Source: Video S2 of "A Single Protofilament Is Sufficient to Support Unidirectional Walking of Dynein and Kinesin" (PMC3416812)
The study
The authors work with purified proteins, not cells. They compare how the motor proteins dynein and kinesin interact with ordinary microtubules and with other tubulin polymers assembled in zinc, whose protofilaments are arranged differently. Some polymers are fixed with glutaraldehyde (GA), which cross-links tubulin, to stop them depolymerizing.

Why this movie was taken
It belongs to a set of gliding assays covering each polymer type, fixed and unfixed, on each motor. Here GA-fixed microtubules lie on a glass surface coated with cytoplasmic dynein purified from porcine brain, in buffer with 1 mM ATP. The methods describe dark-field microscopy for these assays, so polymers appear bright on a dark background without a colour marker; the motors themselves are not labelled. Single panel. The yellow bar is 2 µm. Playback is 40 times real speed; the real interval between frames is not stated and no clock is printed.

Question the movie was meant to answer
How do GA-fixed microtubules behave on a dynein-coated surface with ATP: do they change position, and if so, how fast and along what paths?

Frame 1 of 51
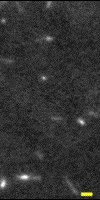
This is a stripped-down motility system: cytoplasmic dynein from pig brain is stuck to glass, and microtubules lie on top in buffer with 1 mM ATP. Each dynein has ring-shaped AAA+ motor domains that couple ATP hydrolysis to a linker swing and to cycles of binding and release by a small stalk-tip domain, which docks between α- and β-tubulin along a protofilament. Dynein steps toward the minus end, so when it is anchored the microtubule should be pushed plus end first. Glutaraldehyde cross-links tubulin, and the test is whether the fixed lattice still offers dynein a usable binding site and track, since cross-linking could alter the docking surface or stiffen the lattice.

At this moment several microtubules lie at or near the surface, sparse and in mixed orientations, as faint, fairly straight rods about 1.5–4 µm long. Contrast comes from scattered light, so the much brighter compact spots, including one on the rod at the lower left, are probably tubulin aggregates, bundles or other debris; dynein itself is unseen. The blurrier pieces may be slightly out of focus and loosely attached. One frame cannot reveal polarity, or separate active gliding from passive binding; that needs displacement along each microtubule's own axis.

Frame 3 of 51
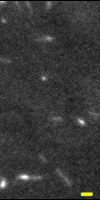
Anchored dynein is probably already driving some of the GA-fixed microtubules, so cross-linking has not abolished a usable track. The long microtubule near the scale bar slides lengthwise by roughly 2 µm over these two frame intervals, staying nearly straight and keeping its heading. The shorter, fainter one nearby advances about 0.8 µm along its own axis in almost the opposite direction. Opposed movements between neighbours argue against bulk flow or stage drift, as do the bright compact objects that hold their places.

If dynein is pushing, each leading end should be a plus end, and the opposite headings reflect how each microtubule landed. At the upper edge one filament enters the field while a faint one next to it draws back out, another opposed pair. The rod beside the left edge withdraws about 0.5 µm along its axis; with only its inner end in view, sliding cannot be told from shortening. The rod carrying the bright body and the short central one show no clear advance; they may be stuck or held by inactive motors. Without the frame interval, these displacements do not yet give a speed.

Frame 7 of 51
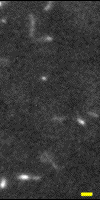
Surface dynein is now moving two GA-fixed microtubules over distances longer than one filament length or close to it, so the cross-linked lattice supports sustained sliding. The one near the scale bar travels roughly 3.5 µm along its axis. The one that entered at the upper edge advances about 4 µm the opposite way, or about 1 µm per frame interval.

The upper microtubule turns as it goes, bowing slightly as its leading end swings to a new heading. In kinesin gliding assays the free tip fluctuates until the next motor captures it, and the rest follows [PMC8866476]; that probably explains this curve, and it means fixation has not made the lattice too stiff to bend.

The lower microtubule reaches the short faint one and overlaps it, and may slow in the last interval; the blur cannot show whether they bind or simply cross. The short one keeps the ground it gained, about 1 µm in all along its axis by frame 4, then halts at about the time the oncoming tip arrives. Its opposite movement was therefore a real displacement, probably a brief push by dynein. The rod beside the left edge goes on withdrawing slowly along its axis, and the faint filament at the upper edge leaves view. The other rods stay put, probably held by inactive motors or stuck to the glass.

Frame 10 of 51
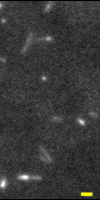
The dynein surface keeps driving the upper GA-fixed microtubule smoothly. Both its ends advance a little over 3 µm in three intervals, close to the earlier 1 µm per interval, so the motors along its path work about evenly. It turns by roughly 25°: the leading part takes the new heading first, the shaft bows, then the rear follows through the bend and the microtubule straightens. That order fits new motors capturing a wandering tip, and the recovery points to an elastic lattice. It passes the end of the stationary rod with the bright tip without stalling or dragging it, so any contact is weak.

The lower microtubule instead slows: its rear covers about 1 µm in the first interval, then only about 0.3 µm in each of the next two, while it overlaps the short faint one, which stays halted. These two had been heading in opposite directions and are now both held back, so binding between them may hinder each, but inactive dyneins gripping either lattice would do the same.

The rod beside the left edge withdraws another half micrometre or so along its axis, far slower than the two long gliders. The remaining rods still show no clear gliding.

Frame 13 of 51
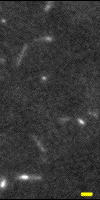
Dynein's grip on the lower GA-fixed microtubule changes from hindered to productive. Its rear advances about 0.3 µm in the first interval, 0.6 µm in the next and 1 µm in the last as it slides off the short faint neighbour, which stays behind. Whatever slowed it was reversible, so permanent lattice damage is an unlikely cause. Recovery on clearing the neighbour fits contact drag, but an inactive dynein letting go, or more active motors engaging, could do the same.

The short central microtubule, earlier listed as stationary, now shifts about 1.2 µm roughly along its axis, mostly in the middle interval. Active motors may have captured it, though a weakly tethered rod could also drift that far.

The upper microtubule keeps its heading, bows briefly and straightens, and slows modestly to 0.7–0.8 µm per interval. Since one filament speeds up while another slows, local motor engagement probably sets each one's pace.

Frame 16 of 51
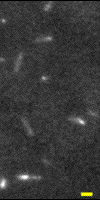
Dynein now drives the lower GA-fixed microtubule at full pace. Clear of the faint neighbour, it slides about 3.5 µm, its own length or slightly more, at 1.0–1.4 µm per interval. Its path steers only slightly.

The short faint neighbour, freed at the same time, also starts to move again: it advances roughly 0.5 µm along its axis in its original direction, opposite to the microtubule that has just left it. Both filaments slowed while overlapped and both resume once apart, which favours mutual drag between oppositely driven lattices, though release by inactive dyneins in that patch still fits.

The upper microtubule, heading the opposite way to the lower one, slows further to roughly 0.5 µm per interval with no filament visibly in its way. Probably some dyneins beneath it are holding rather than stepping, or fewer are engaged; since it ran at 1 µm per interval earlier, a permanent lattice defect is less likely.

The short central microtubule travels another 1.5 µm or so along its axis, mostly in the last two intervals, until its leading end meets the bright compact body, which does not move. Such sustained axial travel makes gliding likelier than drift. Whether it binds the body or just overlaps it cannot yet be told.

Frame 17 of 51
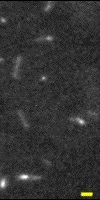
Dynein keeps pushing the lower GA-fixed microtubule at its full pace. It slides about 1.4 µm in this single interval, the top of its recent range, with almost no change in length, so this is transport of the whole filament rather than growth or loss at its ends. Its axis turns only a few degrees, and the rear follows the leading end along nearly the same path, as expected when motors hold the shaft at several points.

The upper microtubule, still heading the opposite way, advances about 0.6 µm at its rear and perhaps 1 µm at its blurred leading end. That hints at recovery from its slowdown, which would fit holding dyneins letting go, but one interval is too little to be sure. The two leading ends are now about 5–6 µm apart and closing.

The short central microtubule barely advances after reaching the bright body, which stays fixed. It may be blocked or bound there, though a brief pause is equally possible.

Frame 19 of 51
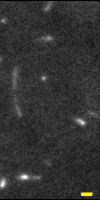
Dynein now brings the two gliding GA-fixed microtubules almost head to head. Their leading ends close from about 5 µm apart to roughly 1 µm or less, although the faint tips make contact uncertain. The upper one advances about 0.9 µm per interval at both ends, confirming the recovery hinted at earlier. Its slowdown was therefore reversible, as expected if holding dyneins let go or more active ones engaged.

The lower one keeps 1.1–1.2 µm per interval, but its front swings into line with the approaching microtubule while its rear still points along the old heading, leaving a shallow bend. Tip capture by new motors would explain this; attraction between the filaments is possible but unnecessary. If both lead with plus ends, they are meeting plus end to plus end.

The short central microtubule's visible tail shortens by nearly 1 µm, mostly in the last interval, while the bright body holds its place. It has probably resumed sliding over or beside the body, making a lasting block less likely than a pause.

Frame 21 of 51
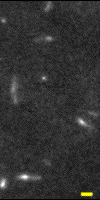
Dynein drives the two opposing GA-fixed microtubules past each other without either stalling. Their combined extent shrinks from nearly 9 µm to about 5 µm, and a brighter middle stretch appears where light scattered by both filaments adds up, so roughly 2–2.5 µm of each probably now overlaps. The lower rear still advances about 1.1 µm per interval and the upper about 0.7–0.9 µm, close to their earlier paces. Each filament therefore seems to keep enough motors of its own, and any friction or bundling between their cross-linked surfaces is weak. The overlap is too blurred to tell whether they lie side by side or one rides over the other. Since contact here costs little speed, drag from the faint neighbour becomes a less secure explanation for the earlier slowdown.

The short central microtubule's trailing part has vanished into the bright body, and a faint tip now emerges about 1 µm beyond it. It most likely slid over or alongside the body, which stays put, so the earlier halt was a pause.

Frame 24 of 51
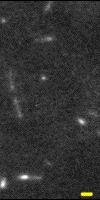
Dynein carries the two opposing GA-fixed microtubules fully past each other, so the overlap was a crossing and not a lasting bundle. Their combined extent is shortest in the first interval, a little over 4 µm, close to one filament's length. It then lengthens by roughly 2 µm per interval, until the rear ends part with about 1 µm between them. That rate matches the sum of their earlier paces, so contact cost little speed. Both emerge about 3.5 µm long, with no sign of joining or breakage. The downward-moving filament now lies close to the line its partner came along. Contact may have steered it, but ordinary tip capture by motors would do the same.

The short central microtubule also clears the bright body and slides on, at very roughly 0.8 µm per interval, until it is mostly out of view. The body stays put without a tail, which settles that they were separate objects and that any binding was transient.

Three filaments have now clearly glided. The short faint one has stopped again, about 2 µm along its axis from where it began, with nothing touching it, so here inactive dyneins or the glass probably hold it. The rod that withdrew slowly at the left edge has gone, and the rods still in view remain stationary.

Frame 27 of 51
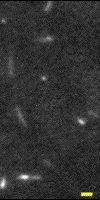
Dynein keeps propelling both GA-fixed microtubules apart after the crossing, but no longer at similar paces. The upward-moving one withdraws its rear by roughly 2.5 µm over three intervals, averaging about 0.8 µm each, below its earlier 1.1 µm. Its outline is blurred, so interval-to-interval variation is uncertain, though the blur could mean part of it sits slightly off the surface.

The downward-moving microtubule advances about 0.6–0.7 µm in the first interval, then only about 0.4 µm in each of the next two, turning a few degrees with both ends keeping step. It slows with no filament touching it, which weakens neighbour drag as a general cause of slowing. Its partner ran fast through about this area, so the glass here is probably not motor-poor; a few dyneins holding on this lattice seems likelier.

The central microtubule has now left view, and the remaining rods stay put.

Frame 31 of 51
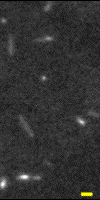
Dynein keeps driving the two GA-fixed microtubules apart, still at different paces. The upward-moving one slides another 3.5 µm or so, roughly its own length, at about 0.9 µm per interval, somewhat faster in the first half. Its path is almost straight, so its leading tip is probably being captured close to the existing axis. The front and rear cover similar distances, which again means whole-filament transport.

The downward-moving microtubule advances only about 1.7–2 µm, near 0.4–0.5 µm per interval, and turns about 5°. Its slower pace has now lasted several intervals with nothing visibly touching it, so a brief snag is unlikely. Both filaments are similar in length and share the same ATP, so the twofold difference probably reflects how many dyneins on each are stepping and how many are holding. Uneven cross-linking seems less likely, since this filament ran faster earlier. The other rods remain stationary.

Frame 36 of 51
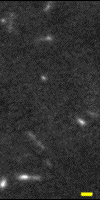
Dynein keeps both GA-fixed microtubules gliding apart, but their paces are now closer. The downward-moving one slides about 3 µm in five intervals, or 0.6 µm per interval, up from 0.4–0.5. It moves fastest in the first three intervals, at about 0.7 µm each, then eases back to roughly 0.5. This partial recovery makes its slow spell look less lasting than the last note suggested, and fits dyneins on it exchanging between holding and stepping. It also turns by roughly 12° while keeping its length near 4 µm, and the leading part bears away first, again consistent with motors capturing a wandering tip.

The upward-moving microtubule averages about 0.8 µm per interval and passes beside the small bright body near the edge without an evident stall. Its leading part grows diffuse, so it may be fluctuating or slightly off the surface.

The downward tip is now about 2 µm from the short, faint, stationary filament, so contact there could retest the neighbour-drag idea. The other rods stay put.

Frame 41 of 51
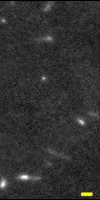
Dynein has brought the downward-moving GA-fixed microtubule back to its earlier full pace. It covers only about 0.4–0.5 µm in the first interval, then averages close to 1 µm per interval, for roughly 4.5 µm in all. The cross-linked lattice still supports fast transport after this long slow spell, so permanent damage is an unlikely cause. Release by holding dyneins, or engagement of more stepping ones, fits better.

The microtubule also turns by about 20°, mainly as it accelerates, with its rear following the new heading of its front. New motors probably captured the tip to one side. This carries it past the short faint filament with a visible gap, so the expected contact, and the test of neighbour drag, did not occur.

The upward-moving microtubule slides out of view at the upper edge, its rear withdrawing at roughly 1 µm or more per interval at first. Only a faint trace remains, too little to judge its later pace. The other rods stay put.

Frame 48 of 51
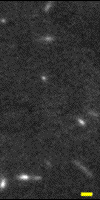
Dynein keeps the downward-moving GA-fixed microtubule gliding past the short faint filament, but unevenly. It covers about 5 µm in seven intervals, averaging 0.7 µm each, so the return to full pace in the last note did not last. It runs fastest around the middle, near 0.8 µm per interval, almost pauses for one interval, then resumes at about 0.7–0.9 µm. With nothing touching it, the hesitation again fits a few dyneins briefly holding while others step, though the faint ends make single intervals uncertain.

The near-pause follows a bend: the leading half swings onto a steeper heading while the rear still points along the old one, and the shaft straightens as the rear comes round, about 18° in all. New motors probably captured the tip to one side, and the bent lattice recovered elastically. Its length stays near 4 µm, so cross-linked tubulin is not visibly lost.

The upward-moving microtubule has gone, and the other rods remain stationary.

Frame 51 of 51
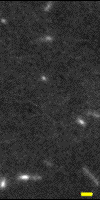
Dynein keeps pushing the last gliding GA-fixed microtubule to the end of the movie. Both ends advance about 2 µm in three intervals, 0.6–0.7 µm each, fastest in the middle one at roughly 0.9 µm. Its length stays near 4 µm, so this is still whole-filament transport, and it turns by less than 10°, as expected if motors capture the tip close to its axis. The uneven pace again fits a changing mix of stepping and holding dyneins, though tip blur limits single intervals.

The short faint filament, like the other rods, only jitters in place here, so it is probably held by inactive motors or stuck to the glass.

Overall, cross-linking leaves a track dynein can use: three microtubules clearly glided in different directions along straight or gently curved paths, mostly at 0.4–1.4 µm per interval, and the short faint one moved about 2 µm early on before stopping. Absolute speed needs the frame interval, and this movie alone has no ATP-free control.

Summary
Cytoplasmic dynein fixed to glass steps along microtubules using ATP and so slides them lengthwise. Minus-end-directed stepping should send plus ends forward, though polarity was not marked. One GA-fixed microtubule slid upward from near the scale bar from the first frames, and another slid down from the upper edge from about frame 3. The upward one slowed while overlapping a short faint filament (frames 8–12), then recovered by frame 13. The two met near frame 19, overlapped at 21 and had separated by 24 at nearly full pace. The downward one slowed in frames 13–16 and again in 25–31, recovered each time, and was still gliding at frame 51. The upward one left around frame 41. A short central microtubule slid past a bright body and out of view (frames 11–27).

The short faint filament moved about 1 µm along its axis in frames 1–4, halted while the upward microtubule overlapped it, moved nearly 1 µm more in frames 14–18, then held. A rod at the left edge withdrew slowly along its axis, at about 0.1 µm per interval, and was out of view by about frame 20; a faint filament left at the upper edge in frames 1–5.

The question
GA-fixed microtubules do change position on dynein with ATP. At least three slid along their own axes on straight or gently curved paths, turning about 5–25° at a time, leading end first. Frames 1, 13 and 31 show the upward run; 13, 21, 31 and 51 show the downward one. Opposite headings among fixed bright bodies exclude flow or stage drift.

The movie answers movement and path clearly, but speed only partly. Paces were mostly 0.4–1.4 µm per frame interval, averaging about 0.9 for the upward microtubule and 0.8 for the downward one, and converting them to µm per second requires that interval. In the companion movie of unfixed microtubules on dynein, one long filament slid roughly 0.8 µm per interval, so fixation need not slow gliding much if both were recorded at the same interval; one filament is too few to be sure. Several rods stayed put, and there is no ATP-free control here.

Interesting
First, two opposing microtubules crossed with little slowing (frames 19–24), and the downward one then followed much of its partner's earlier route. Cross-linked lattices may stick weakly, and that strip may be rich in active dynein. The crossing is clear; the shared-track idea is uncertain. Labelled dynein and many crossings would test it.

Second, pace changed reversibly on each microtubule, often without visible contact (downward one, frames 13–19 and 25–41). A shifting balance of stepping and holding dyneins is likely but unproven. Varying dynein density or ATP, and tracking many unfixed microtubules, would separate motor effects from uneven fixation.

Third, the short faint filament and the upward microtubule, driven in opposite directions, both lagged while overlapped and both moved on after parting (frames 5–18). Mutual drag between their lattices would explain this, but the easy crossing later shows that contact does not always slow a filament, and the short one then stopped with nothing touching it. Short filaments may engage few motors and be held by a single inactive one. I am unsure which mattered. Tracking many filaments by length, with ATP-free controls, would help.

